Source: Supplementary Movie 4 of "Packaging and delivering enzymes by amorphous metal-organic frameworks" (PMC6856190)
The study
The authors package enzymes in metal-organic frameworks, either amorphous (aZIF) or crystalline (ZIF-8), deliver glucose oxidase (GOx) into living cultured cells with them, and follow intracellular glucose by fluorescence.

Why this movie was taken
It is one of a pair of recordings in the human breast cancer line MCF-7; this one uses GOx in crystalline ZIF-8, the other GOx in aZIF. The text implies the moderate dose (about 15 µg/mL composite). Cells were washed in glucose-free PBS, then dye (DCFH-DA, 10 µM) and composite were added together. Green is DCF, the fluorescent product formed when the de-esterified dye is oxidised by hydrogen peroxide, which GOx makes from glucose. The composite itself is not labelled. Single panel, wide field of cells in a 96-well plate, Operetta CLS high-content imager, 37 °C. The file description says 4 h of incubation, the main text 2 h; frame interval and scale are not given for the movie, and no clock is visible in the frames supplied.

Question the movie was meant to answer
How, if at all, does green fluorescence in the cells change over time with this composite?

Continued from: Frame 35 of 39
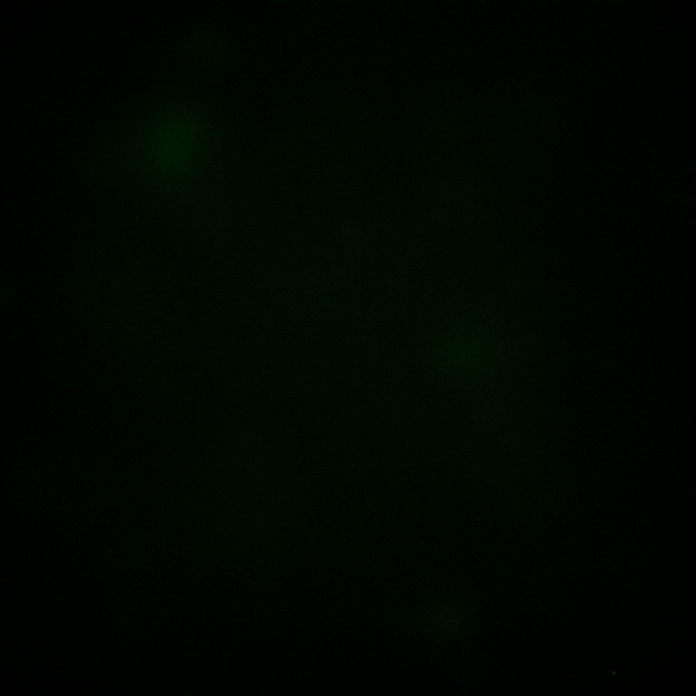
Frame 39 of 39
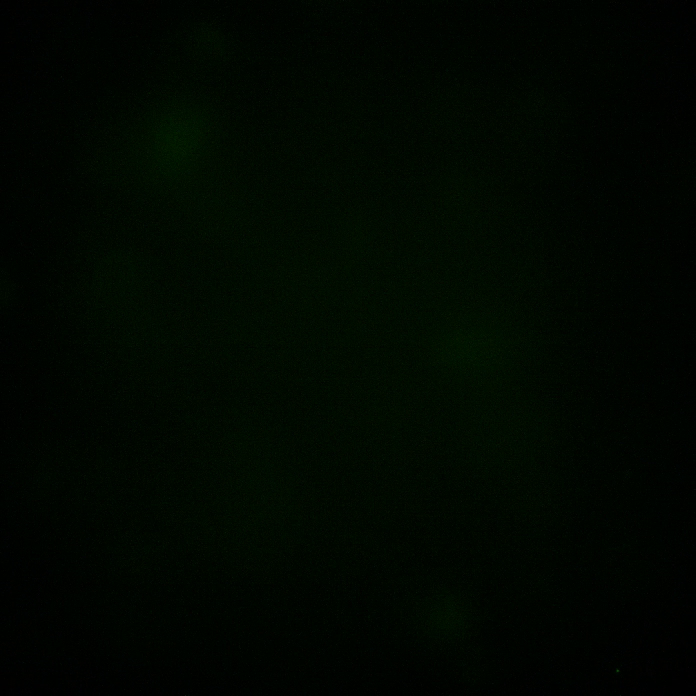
The last two MCF-7 cells still fade relative to the medium, the upper-left one by about a fifth, while the medium brightens further. The patch near the bottom edge holds its recent gain without adding to it, and the cell-sized patch below the upper-left survivor becomes more distinct. Neither shows whether it is a living cell: bound DCF, dye taken from the medium or a cell drifting into focus would look alike.

Across the movie, DCF rose at least fourfold in the brighter cells, then was lost from nearly every cell, so GOx in ZIF-8 produced no sustained increase inside them. The medium did the opposite, rising from near darkness to about ten times its early level, so that the whole field ends as bright on average as at its early peak. Dye released by cells can explain the first part of that rise, but the later part continues after they have emptied and probably reflects oxidation outside them. Narrow apertures keeping glucose from the enzyme could explain the weak cell signal, but so could poor uptake, little remaining glucose or dye loss hiding peroxide production. In the companion aZIF recording, cells brighten for longer and many stay visible to the end, yet its medium also rises. Dye-only and empty-ZIF-8 controls are still needed.

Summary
MCF-7 cells trap DCFH after esterases cleave DCFH-DA, and oxidation turns it into fluorescent DCF. GOx could supply peroxide by oxidising glucose, but haem proteins or iron must help peroxide oxidise the dye, and antioxidant enzymes oppose it. DCF is therefore an indirect signal that also depends on the cell keeping its dye.

No clock or interval is given, so times are frame numbers. The cells begin dim and gain DCF together, by about 75, 55, 35 and 20% in successive intervals to frame 5; by frame 6 the brighter cells have risen at least fourfold, with focus and rounding contributing a little. Cells begin disappearing at frame 5. From frames 6 to 10 DCF leaves one cell after another, often in place and within one interval, probably through failing membranes, while some cells may detach. By frame 15 only two cells stay clear. The compact one fades; the upper-left one gains briefly (frames 17–19) and then fades too. The medium between cells, dark until frame 4, brightens from frame 5 to the end, about tenfold overall.

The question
Inside cells, DCF rises early and then falls to near background: compare frames 2 and 6 for the rise, 6 and 9 for the collapse. No sustained cellular increase appears. Outside them it rises late: compare the cell-free space in frames 4, 10 and 39. The field ends as bright on average as at its early peak, so a whole-well reading would mislead.

The movie answers only partly what this says about GOx in ZIF-8. The early rise could come from dye loading, ordinary oxidants, light or some GOx activity. After frame 6, dye loss can hide peroxide production, so low DCF does not show that the enzyme is inactive or that glucose cannot enter the crystal. In the companion aZIF movie, cells keep brightening to about frames 13–16, some to saturation, and many remain visible at the end, so this early mass loss is not inevitable in the assay. Different fields and an unstated display scale limit the comparison. Its medium also brightens. Dye-only and empty ZIF-8 recordings, with a viability marker, are needed.

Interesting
First, touching cells lose DCF at different times (frames 6–10). Each may cross its own threshold of membrane damage, though dye export is possible; hepatocyte lines retain DCF poorly (PMC8147027). I am fairly sure of the staggered loss, but not of its cause. Propidium iodide, calcein and transporter inhibitors, with empty ZIF-8, zinc chelator, catalase and reduced-light controls, could separate these.

Second, the medium brightens in two phases: during the collapse (frames 5–9), probably by dye escaping from cells, and again, fastest after about frame 28, when few dye-filled cells remain. Oxidation outside cells, by GOx, light or the probe itself, is my guess for the second phase, with moderate confidence. Cell-free wells with dye and composite, with and without catalase, would test it.

Third, several angular cells round up between frames 6 and 9 while still holding dye, and two broaden shortly before losing it. Faint patches stay where several cells emptied, so at least these remains probably did not detach. Weakening adhesion and then swelling is plausible, with moderate confidence because focus changes too. Brightfield z-stacks with a membrane dye, with and without calcium, would test it.

